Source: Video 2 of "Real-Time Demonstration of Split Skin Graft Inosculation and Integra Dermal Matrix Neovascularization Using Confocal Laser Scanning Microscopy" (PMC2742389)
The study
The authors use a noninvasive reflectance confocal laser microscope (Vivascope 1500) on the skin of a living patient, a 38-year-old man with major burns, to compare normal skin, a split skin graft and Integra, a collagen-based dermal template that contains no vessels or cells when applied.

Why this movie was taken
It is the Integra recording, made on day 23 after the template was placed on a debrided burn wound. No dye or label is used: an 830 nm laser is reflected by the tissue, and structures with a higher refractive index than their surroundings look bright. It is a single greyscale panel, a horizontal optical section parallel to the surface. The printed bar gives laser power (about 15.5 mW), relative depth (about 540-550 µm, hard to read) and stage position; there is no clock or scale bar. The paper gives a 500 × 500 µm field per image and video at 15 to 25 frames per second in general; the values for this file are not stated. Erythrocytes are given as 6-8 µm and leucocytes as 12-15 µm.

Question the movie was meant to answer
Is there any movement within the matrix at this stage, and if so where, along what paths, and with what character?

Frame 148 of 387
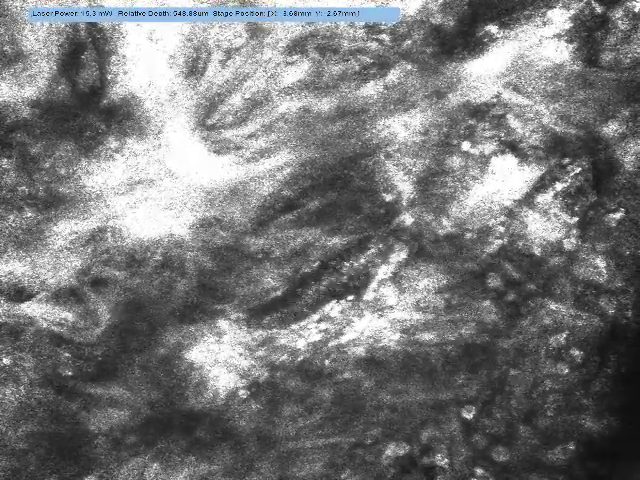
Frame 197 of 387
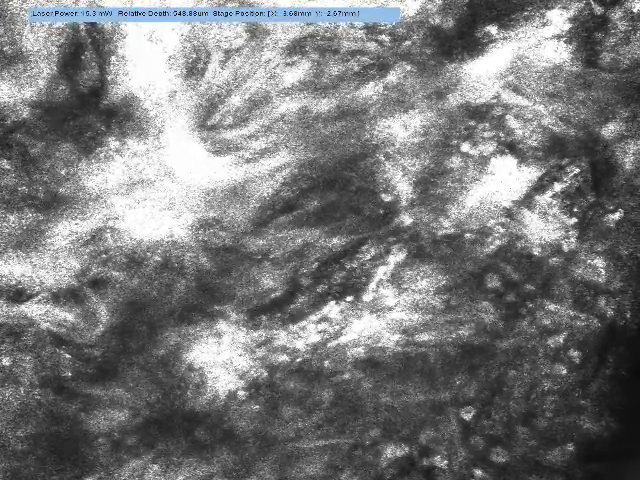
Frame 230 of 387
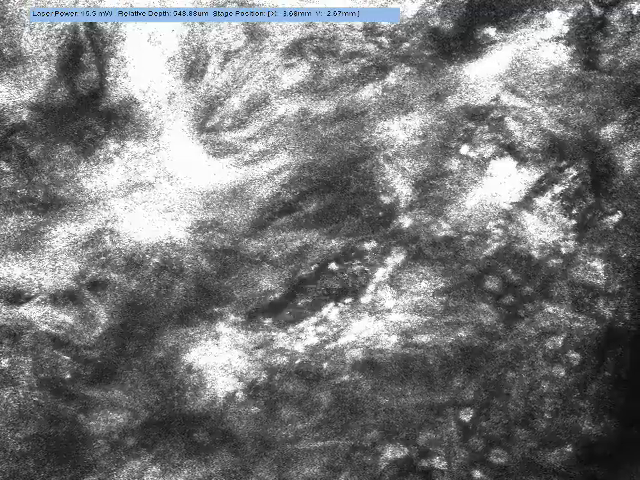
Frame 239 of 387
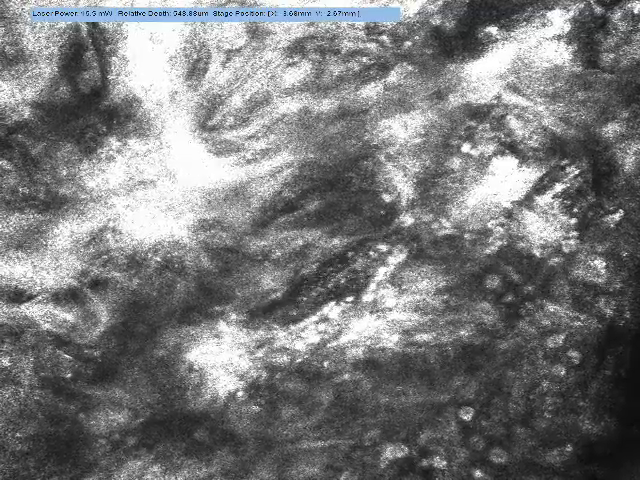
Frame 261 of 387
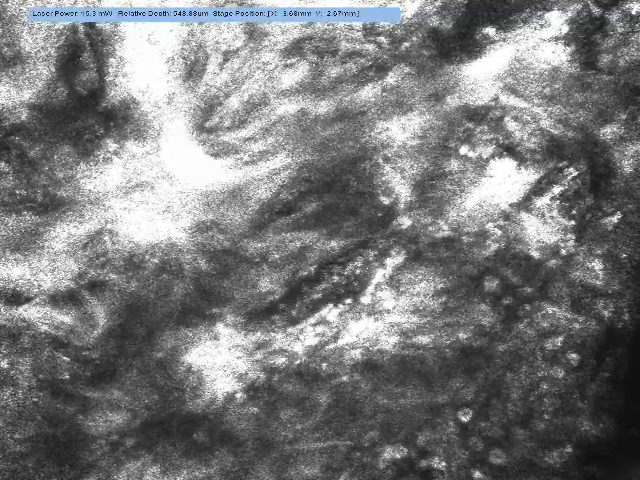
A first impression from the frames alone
One dim body creeps steadily along the upper wall beside a much faster stream: a probable label-free rolling leucocyte. Seen (frame-by-frame notes): one body is found in successive images and moves about 31-36 µm toward the upper end, while grains beside it are replaced every image. Inference: wall contact slows a leucocyte that the blood pushes along, which suggests adhesive endothelium of venular type in a very young vessel. The speed of about 11-22 µm/s depends on an assumed file frame rate.

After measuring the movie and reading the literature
One cell creeps along a new vessel's wall
In a new blood channel growing inside a burn patient's artificial dermis, one cell-sized body (1 seen in one movie) crept along the wall at roughly 10-20 micrometres per second while the other bodies beside it were gone by the next image, as a white blood cell rolling on the vessel lining would, though its cell type was not tested.

A burn patient's dermal template has, by day 23, acquired wide blood channels. The first reader noticed one dim body creeping along the upper wall of the central channel while the blood beside it was replaced at every image. That observation holds, for one body in one movie. What kind of cell it is, and what holds it back, cannot be tested in this unlabelled recording.

The file repeats each acquired image three or four times, giving 124 real images. With repeats merged and drift removed, a kymograph along the wall shows one slanted line; mid-stream shows only isolated glints. The body advances 41 pixels, about 32-35 µm, between frames 180 and 223. It is found again in 14 of 14 next images, always within a few pixels. A search of the whole lumen scores it twice the best shuffled value and finds no independent second slow body. That search detects injected bodies as bright as this one but misses most that are half as bright.

Conspicuous bodies in the stream, 23 of them, are not re-found above chance within 45 pixels in the next image, though injected test bodies moving up to 40 pixels are. If they stay in the focal plane, they move over fourteen times faster. Nine other bodies pass along the creeper's own lane, and none moves slowly (0 of 9). This speaks against a generally slow layer at the wall, although those bodies are brighter and may lie at a slightly different depth.

A leucocyte held back by brief contact with the endothelium explains this best. Its speed, 11-23 µm/s for assumed file rates of 15-30 frames per second, lies in the range measured for leucocytes rolling in human mouth mucosa, and it meets the clinical motion criterion. Against this, its bright part, about 9 by 6 µm, is smaller than the 12-15 µm the paper gives for leucocytes, and it is dimmer than the brightest stream bodies. Its steps show no stop-and-go beyond tracking jitter, and its fate at frame 226 is hidden by passing bright cells. Another adhering body, such as a platelet clump, remains possible. Venular type and adhesive endothelium are not shown.

The source paper reports only rapid flow, and none of its figures shows the event. Label-free rolling in people is well documented in mucosa. I found no account of it in a vessel of a dermal template, so this is a new case of a known behaviour. The other two movies cannot test it.

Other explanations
1. Another adhering body: red cell, platelet clump, platelet-leucocyte aggregate or detached cell (0.15). For: small bright part and low brightness. Cannot be excluded without a label.
2. A cell or clump carried passively in a slow marginal layer or a side lane (0.10). For: it follows the dark strip. Against: 9 other bodies in the same lane pass in a single image, 0 of 9 slow; those 9 are bright and may sit slightly nearer the stream or in another plane, so this is strong but not final.
3. A cell crawling in or outside the wall (0.02). Against: tens of µm in a few seconds is too fast for crawling (established knowledge).
4. Aliasing or unrelated glints (0.02). Against: 14 of 14 consistent steps and 6.24 against a shuffled 3.01.
5. Drift, codec residue or repeated frames (0.01). Against: images registered, held frames merged, fixed patch jitters only 1.3 px.

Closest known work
Nearest opened: PMC10587353 (passages), label-free oblique back-illumination imaging of rolling leucocytes in human oral mucosa, 58 ± 28 µm/s healthy and 11 ± 6 µm/s inflamed. Same behaviour and speed range; differs in optical method, mature mucosal vessels and many cells. Left as new: only the setting, one body in a new vessel of a dermal template.
PMC6164176 (passages opened): label-free sidestream dark-field counts of rolling sublingual leucocytes in sepsis and controls, defined as slower than the stream along its edge. Our body meets the motion criterion, but not a proof of cell type.
PMC3414823 (abstract only): human leucocyte rolling in human skin xenografts in mice.
PMC2742389 (source, opened): same movie, only fast flow reported.
From memory (lead, not found): reflectance confocal video studies of leucocyte rolling in patient skin; if correct they narrow the novelty further. No rolling in Integra neovessels found, in openly licensed papers only.

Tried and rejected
Stream velocity by cross-correlation: no peak above the shuffled null (z 2.1 against a 95% limit of 3.07), so only a lower bound, conditional on cells staying in plane. A second slow body: none above the null, with sensitivity limited to amplitude of about 50 or more. Stop-and-go steps: not separable from jitter. Following the body before frame 180 and after 223: correlation 0.76 or less going back, and a jump to a bright passing body at frame 226, so origin and release are unresolved. Single-step correlation alone is weak evidence, since 26% of random-image matches also exceed 0.8; the consistent displacement carries the argument. Other two movies: no suitable vessel.

